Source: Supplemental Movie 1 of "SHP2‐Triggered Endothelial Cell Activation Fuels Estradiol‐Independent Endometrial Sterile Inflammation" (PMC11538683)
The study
The authors study endometrial hyperplasia, a disease linked to excess estrogen, and ask how blood vessel endothelial cells respond to estradiol (E2) and what part the tyrosine phosphatase SHP2 plays. They use patient tissue, mice, organoids and cultured human umbilical vein endothelial cells (HUVECs).

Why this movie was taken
The caption gives only the movie's name and the text does not cite it. It most likely belongs to the live calcium measurements in HUVECs given E2. Green is then presumably a fluorescent calcium indicator (brighter when calcium rises); the dye is not named in the available text. It is unsure whether this recording is E2 alone, E2 after the SHP2 inhibitor SHP099, or E2 in EGTA-treated medium with 2 mM CaCl2 added back later. The time of any addition, the frame interval and the total duration are not given. Single panel, green on black; no clock visible in the frames seen; scale bar 20 µm. The file has 384 frames, only about 30 of them distinct.

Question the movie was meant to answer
Does the intracellular calcium signal of these cells change during the recording and, if so, when, in which cells and where within them?

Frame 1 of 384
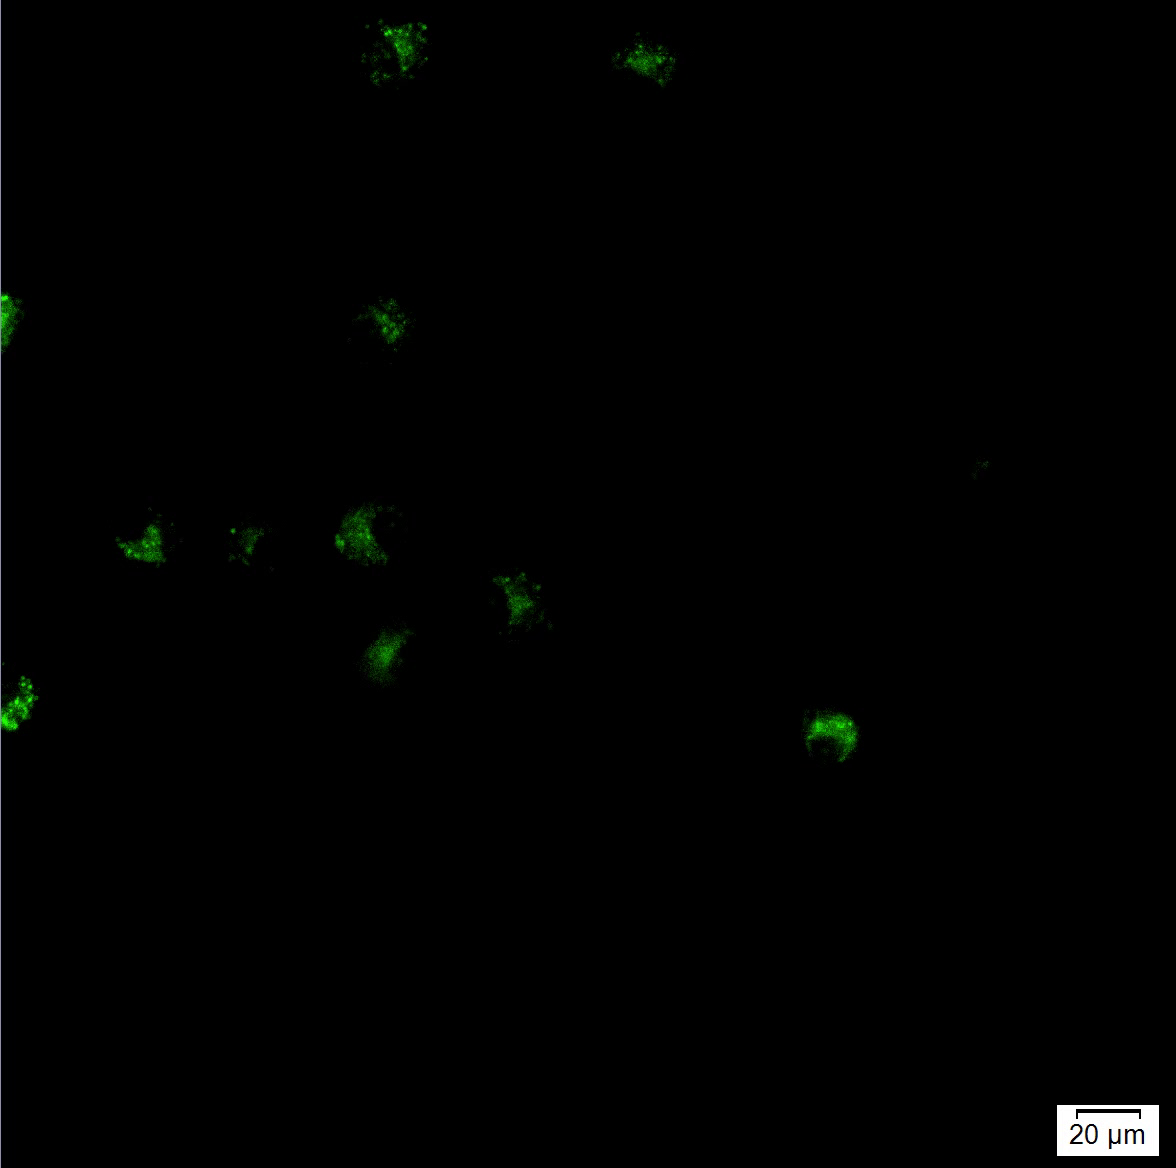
Human umbilical vein endothelial cells normally keep free cytosolic calcium near 100 nM by pumping it out across the plasma membrane and into the endoplasmic reticulum. In endothelial cells generally, estradiol can act within seconds to minutes through membrane-associated estrogen receptors, activating kinases and phospholipase C. The resulting IP3 opens ER channels, and the emptied store then calls in calcium through STIM–Orai channels. SHP2, a tyrosine phosphatase, could tune the kinase steps. The experiment presumably asks whether estradiol triggers such a rise; an EGTA-then-calcium version would separate store release from entry.

About ten cells, scattered and not forming a monolayer, are in what looks like a low-calcium starting state, though one frame cannot establish a baseline. The presumed calcium indicator gives only a dim signal, uneven from cell to cell. It forms crescents or wedges, roughly 15–20 µm across, with bright puncta, and several curve around a dark area that is probably the nucleus. That pattern suggests much of the signal comes from thick perinuclear cytoplasm and organelles, with thin cell margins too faint to see. The puncta may be dye trapped in vesicles, lysosomes or mitochondria, so they need not mark local calcium release. Cell-to-cell differences may likewise reflect dye loading or focus.

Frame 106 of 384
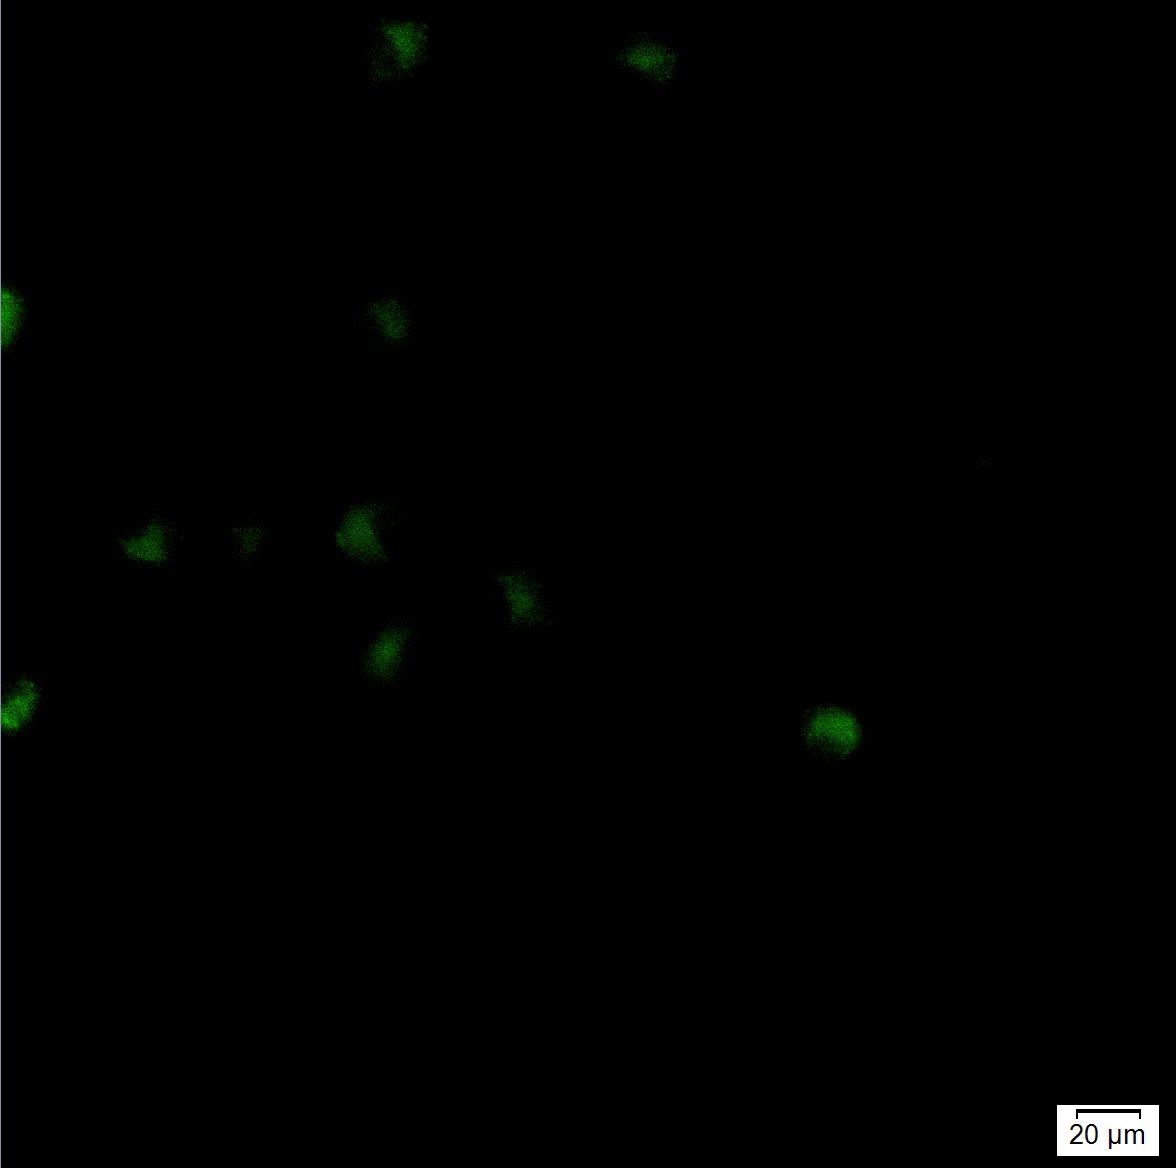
The endothelial cells show no clear calcium rise yet. They hold nearly the same dim, punctate pattern from the start until just before frame 106, losing only a few percent of signal, which could be slight bleaching. That supports a quiet starting state in which calcium pumping balances leak. At frame 106 every cell loses its sharp puncta and shows a smoother glow, with the perinuclear cytoplasm about 15–30% dimmer, and in the rounded cell the signal now covers the dark region taken to be the nucleus.

Free calcium spreading through cytosol and nucleus could look diffuse, but store release or entry should brighten the indicator, and these cells do not brighten. Organelles emptying their dye together in separate cells is also unlikely. A focus shift, perhaps from adding solution, fits better: all cells blur and dim in one step, and they move together by about half a micrometre, as if the dish had been nudged. The lost puncta and filled-in nucleus therefore cannot be read as calcium movement, and a modest calcium change could be hidden beneath them.

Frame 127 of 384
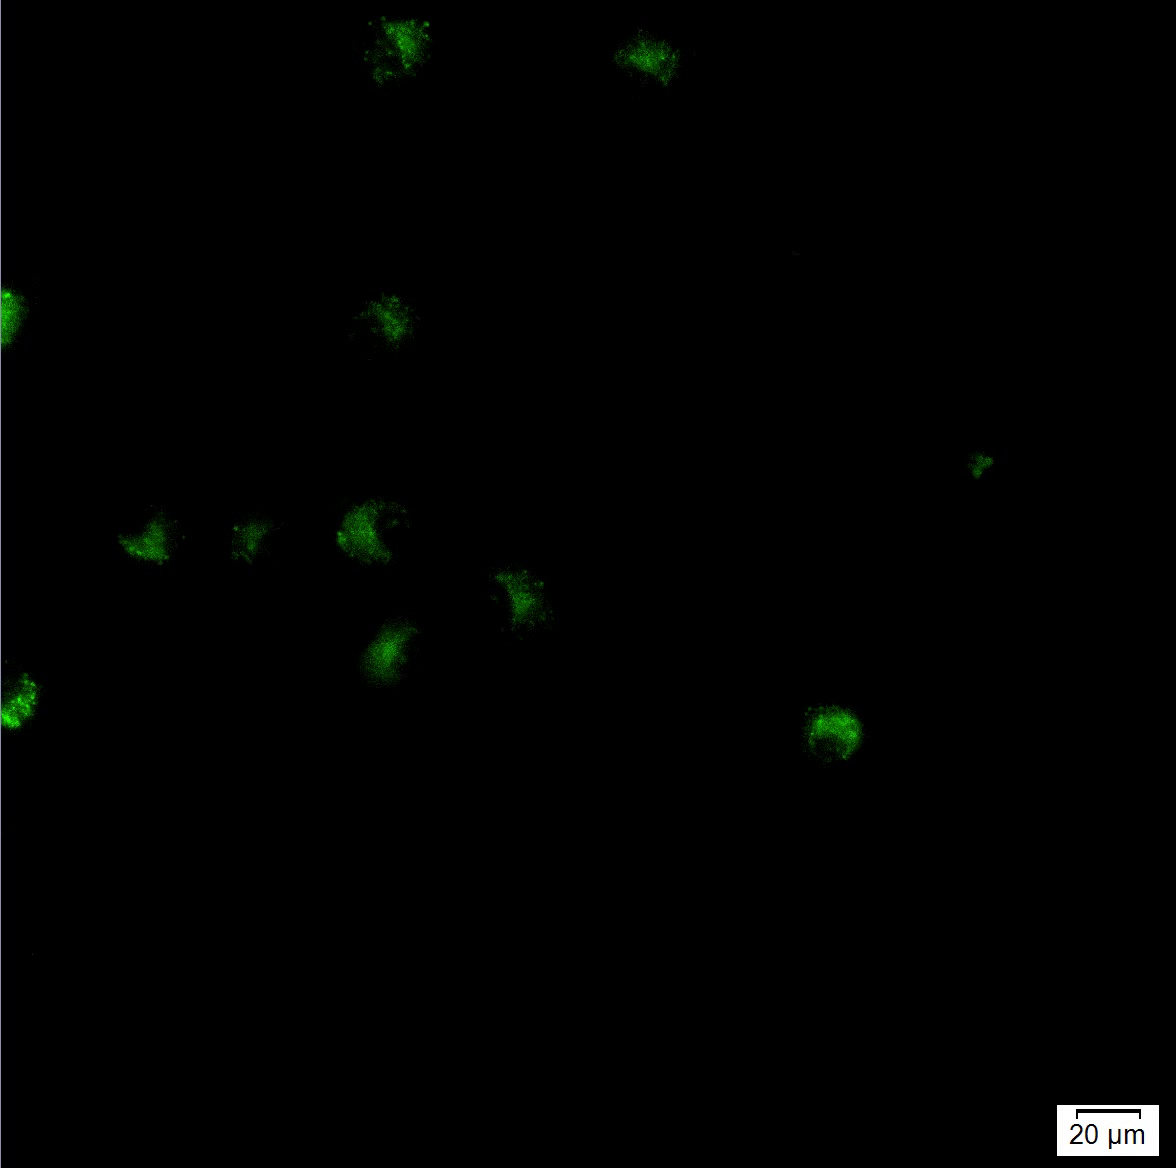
The endothelial cells have kept their organelles and perinuclear layout, and their signal is now climbing modestly, though not in a way that shows a calcium rise. Some puncta return by frame 117 and more by frame 127, while the rounded cell's presumed nucleus becomes dark again. This recovery across separate cells supports the focus explanation: dye that had really left vesicles or mitochondria would be unlikely to refill them together.

The recovery does not simply restore the first view. By frame 127 the perinuclear cytoplasm of every whole cell in view is brighter than before the blur, from about 10% in the rounded cell to nearly double in the small middle cell of the row of three. A small cytosolic calcium rise is possible. However, a faint spot, perhaps a nucleolus, begins to show inside the nucleus of the row's third cell, and an isolated clump 7–8 µm across, barely detectable before, becomes plain. Both suggest that a different level of the cells has come into focus. The clump may be a cell fragment or a weakly loaded cell. An increase that continues at stable focus would favour calcium.

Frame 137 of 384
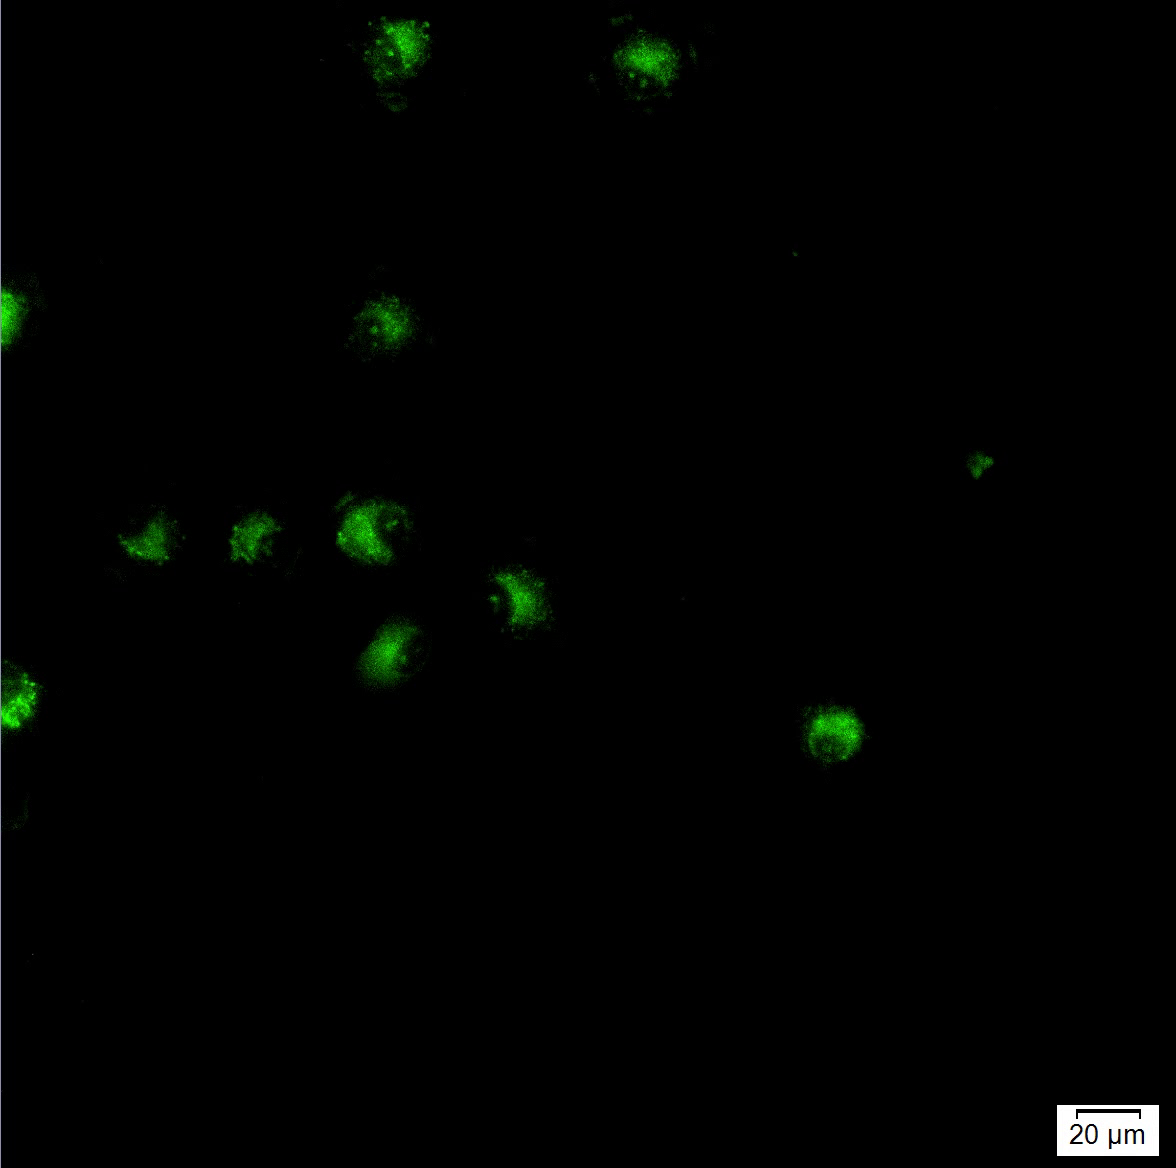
The endothelial cells now brighten unevenly, which is what an early calcium rise could look like, but focus is changing too. The presumed indicator roughly triples in the perinuclear cytoplasm of the small middle cell of the row, and about doubles in the row's third cell, the crescent-shaped cell beyond it, the cell above the row and both cells of the upper pair. The smooth cell gains about 70%. The leftmost, wedge-shaped cell of the row and the rounded cell away from the group lag, with gains of about 30% and 50%.

The isolated clump also brightens, by about 40%, so a shared optical change may account for a gain of that size and for the laggards. The larger gains exceed it, and some puncta keep their places, so calcium could contribute in those cells.

Faint patches appear at several cell margins, and spots emerge within nuclei that were almost empty at frame 127. Higher calcium could lift thin cytoplasm and soluble dye above detection, yet bringing the nuclei and flat cytoplasm into focus would do the same. ER release through IP3 receptors and entry through Orai channels remain indistinguishable, because the signal shows no origin.

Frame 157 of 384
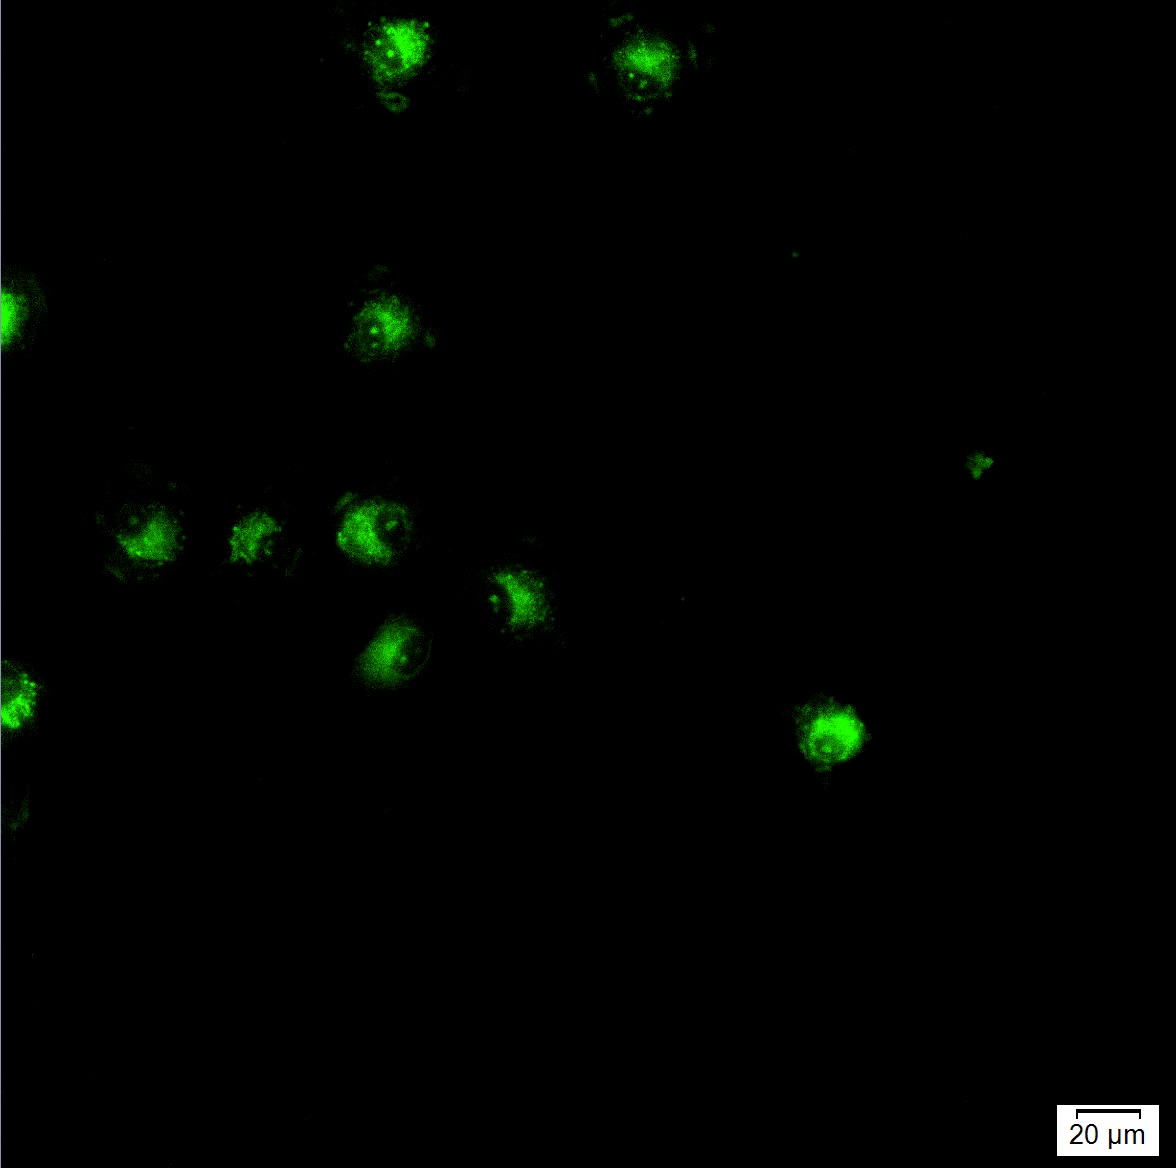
The endothelial brightening now reaches the cells that lagged, so the rise has two waves of cells. Between frames 137 and 147 the leftmost cell of the row, the rounded cell away from the group, the cell above the row and the nearer cell of the upper pair gain about 50–60%; the last two had already doubled once. The small middle cell, the row's third cell, the crescent-shaped cell, the smooth cell and the far cell of the upper pair, which had nearly finished rising, gain only 10–20%. By frame 157 all climb only a few percent more, except that the rounded and leftmost cells gain about 10%. Staggered timing fits cells crossing their own IP3 threshold, and a held level would fit continuing entry through Orai channels. Cells at different heights coming into focus in turn would look similar, and with no known frame interval neither can be excluded.

The isolated clump rises by about 15%, as much as the early cells do, so their small further gain need not be calcium. A fine rim appears around the smooth cell's nucleus. Round spots inside several nuclei are probably nucleoli binding dye. The surrounding nucleoplasm stays dark, although calcium normally passes through nuclear pores, so much of the indicator may sit in organelles.

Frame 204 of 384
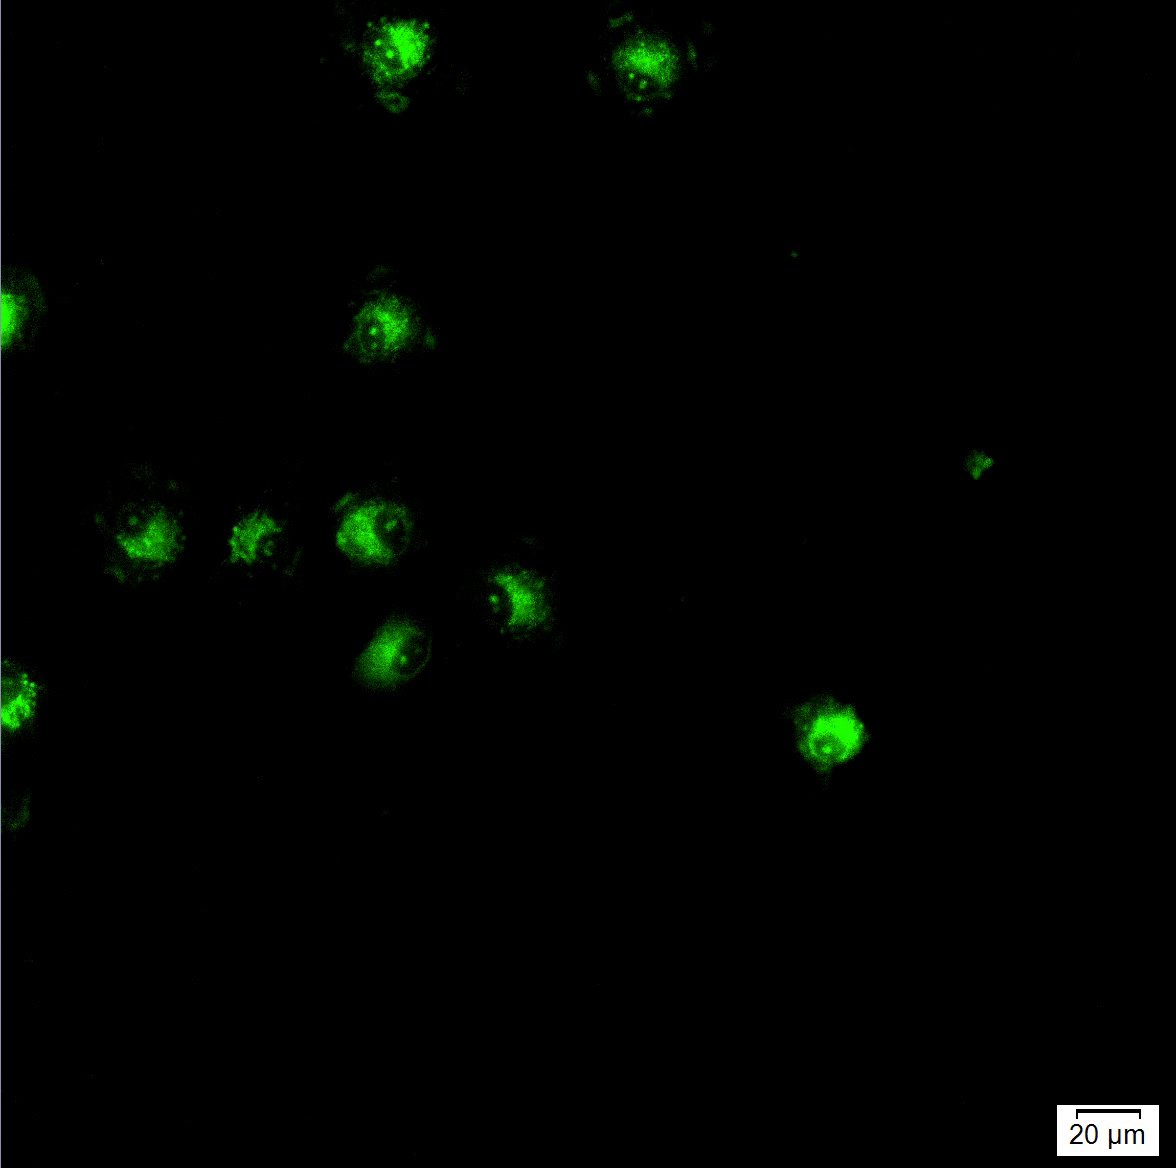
The endothelial cells settle near a steady level: from frame 157 to 204 no cell fades or oscillates, no wave crosses any cell, and the signal only creeps upward, by about 6–12% in most perinuclear cytoplasm. The faintest thin margins rise proportionally more, but from barely detectable levels. Puncta, nucleolus-like spots and mostly dark nucleoplasm stay in place. The rounded cell's margin looks fuller, and its bright perinuclear cytoplasm is at the detector's limit in places, which could hide a further rise.

A slow increase in calcium entry over extrusion could raise all the cells a little. The isolated clump creeps up too, by about 4%, so part of the drift is probably recording rather than physiology.

If the earlier brightening was calcium, influx now roughly balances extrusion by plasma membrane pumps and reuptake by SERCA. In endothelial cells generally, store release alone decays as these pumps work, so a long-held level would favour continuing entry, probably through Orai channels; the unknown frame interval leaves that open. The level was also reached as focus settled, so holding it does not confirm the rise.

